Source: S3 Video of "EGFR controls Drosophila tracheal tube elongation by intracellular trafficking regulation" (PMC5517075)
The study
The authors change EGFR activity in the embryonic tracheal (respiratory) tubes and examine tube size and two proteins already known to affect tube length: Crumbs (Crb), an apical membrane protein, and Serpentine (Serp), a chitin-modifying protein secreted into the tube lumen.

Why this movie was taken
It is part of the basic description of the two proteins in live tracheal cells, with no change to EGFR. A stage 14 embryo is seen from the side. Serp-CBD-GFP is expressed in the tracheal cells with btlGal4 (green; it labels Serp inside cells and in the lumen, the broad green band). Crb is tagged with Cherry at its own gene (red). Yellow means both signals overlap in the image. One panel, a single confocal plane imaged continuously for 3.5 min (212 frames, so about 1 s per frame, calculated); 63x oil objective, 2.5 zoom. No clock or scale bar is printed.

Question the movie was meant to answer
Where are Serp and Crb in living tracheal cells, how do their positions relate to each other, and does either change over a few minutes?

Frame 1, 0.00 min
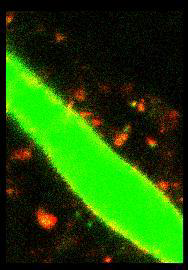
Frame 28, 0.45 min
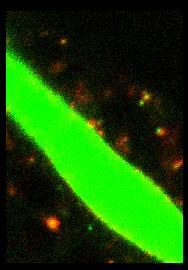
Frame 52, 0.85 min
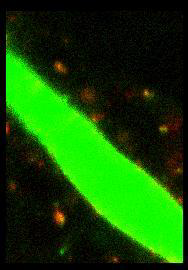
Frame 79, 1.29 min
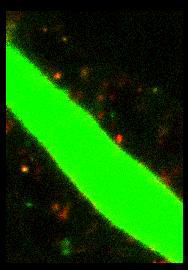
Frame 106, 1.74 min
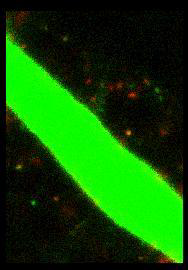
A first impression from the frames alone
A two-domain Serp/Crb body turns, its parts separate, and a bright Crb body then sits at the apical membrane. The notes describe one two-domain body late in the movie; this looks like an earlier example. From about 0.60 to 0.90 min one compact body has a Serp-richer pole and a Crb-richer pole, and the axis joining them swings round. At 1.00-1.09 min Crb lies on the lumen-distal side. At 1.19 min a faint Serp-rich spot and a Crb spot are apart, with the Crb part closer to the lumen. At 1.29 min a bright Crb body with little Serp sits beside the apical membrane nearby. A sorting endosome could export Crb toward the surface and keep Serp. The optical section shifts at 1.14-1.26 min, so the final Crb body may be a different one entering focus.

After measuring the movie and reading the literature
Apparent vesicle split probably comes from refocusing
In one fly airway cell, a spot that seemed to split its two cargoes shows no visible split: its red part joined from outside and faded away, and the bright red spot later seen near the tube appeared separately while the focal plane was shifting.

The needed test, imaging in depth, does not exist for this movie, so identity of bodies between frames 57 and 71 is inferred. Everything below concerns one body in S3.

Tracheal cells at stage 14 hold many endosomes with Crb, Serp or both. The reader proposed that one body turned, split, and sent Crb to the apical membrane. The two poles are real: two Gaussians fit better than one in 19 of 19 frames from 38 to 56, beyond channel misregistration. The axis does swing sideways.

How the pair formed is less certain. The Crb pole is first clear at frame 38, 14 px away, and closes to about 5 px by frame 44. This favours two bodies meeting, but some red signal lies between them from frame 38, so a stretched single endosome is possible. I give meeting 60%.

The split was not seen. The Crb pole broadens and fades by frame 57, as if leaving focus. A wide aperture loses 55% of Crb and 30% of Serp, but the 5-px core changes little, -14% and +8%: what goes is mainly the second pole. Around frame 71 another Crb spot appears 15 px away with background between them, brightens almost in place, and reaches about twice the remnant's Crb. It soon has comparable Serp, and stays 9-10 px from the lumen edge for 32 frames, so neither 'little Serp' nor apical arrival holds. The lumen width changes at the same time and more tracks start. Against a simple focus change, existing tracks did not brighten as a group. New bodies often appear away from others: 58 of 77 track starts, 22 near the lumen. I put 80% on a separate body entering focus and 5% on export from this endosome.

S4 offers one look-alike: a Serp vesicle approaches, overlaps a Crb body and moves on, leaving it behind. Focus changed there too, so it shows that a two-domain appearance can arise from vesicles passing, not that they touched. A broader automated screen failed its positive controls and gives no frequency.

The source paper already reports two-domain endosomes, fusion or resolution into distinct vesicles, and Crb recycling, using this movie in Fig 6D but marking other bodies; Fig 7G gives the model. Endosome encounters are known in 3D elsewhere. What remains is a caution about single-plane movies, not a new finding.

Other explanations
(a) One sorting endosome exports Crb to the surface and keeps Serp: about 5%. For: two real poles, red signal between them at frames 38-40, and the paper's model. Against: no visible split, gap at background at frames 71-73, new body has more Crb than the remnant and comparable Serp, no arrival in 32 frames.
(b) One stretched two-domain endosome that retracts, then loses Crb by sorting or degradation, unrelated to the apical body: about 20%. For: partial bridge; 8-px Crb loss exceeds Serp loss (-55% against -30%). Against: core nearly constant (-14% and +8%), lost pole broadens as if defocused.
(c) Two bodies dock and exchange cargo: about 8%. For: about 14 frames together. Against: core composition nearly unchanged; exchange not measurable here.
(d) Misregistration or compression makes the poles: about 1% at frames 38-56, plausible for the 3-px offset at 58-69.
(e) Bleaching explains the Crb fall: about 2%; a neighbouring body brightens over the same frames.
Rivals (b) and (c) concern the poles and are compatible with the best explanation for the apical body; the figures do not add to 100.

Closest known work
Nearest: PMC5517075 (source, opened): same movie, same two-domain endosomes, same sorting and recycling idea. Left as new: only the frame-by-frame reading of this one body and the caution about focus; no new biology.
PMC10397212 (opened in passages): lattice light-sheet imaging of APPL1/EEA1 endosomes with collisions, kiss-and-run and fusion, thousands of events in 3D; the same kind of two-colour encounter, other markers and cells.
PMC9359993 (opened in passages): FERARI-mediated kiss-and-run with sorting endosomes and cargo flow; matches rival (c), not tested here.
PMC7090908 (opened in passages): apical Crb transport by Dynein and MyoV, Rab11 and exocyst in follicle cells; no Serp.
PMC4302886 (abstract only): Serp uptake and delivery to the lumen, dependent on rab9 and shrub.
PMC4728308 (abstract only): Rab5-dependent Crb endocytosis in trachea.

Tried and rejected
First fit script failed on an edge index, rerun as a check. Automated two-colour pair screen gave 11 episodes in S3 and 26 in S4, but missed both the target body (frames 38-56) and the S4 encounter (147-168), and many S4 hits lie along the side branch; its counts are not used. Test for general brightening at the plane shift was negative. Frame-to-frame red correlation dropped only modestly at frames 66-78 and stays low later, so it is weak evidence. Fits at frames 58-69 (3-px offset), frame 70 (R20) and after 75 (broad second component) are not treated as two bodies. Tracking has a 6-px gate, so it cannot exclude fast jumps. In S4 two neighbouring bodies stayed distinct from frame 255 to 349, no obvious split or fusion. My first version gave the encounter and the focus change one joint 80%; after the bridge measurement these are separated, 60% and 80%. It also used the 8-px Crb loss as the main evidence for selective removal; the 5-px core shows little change.

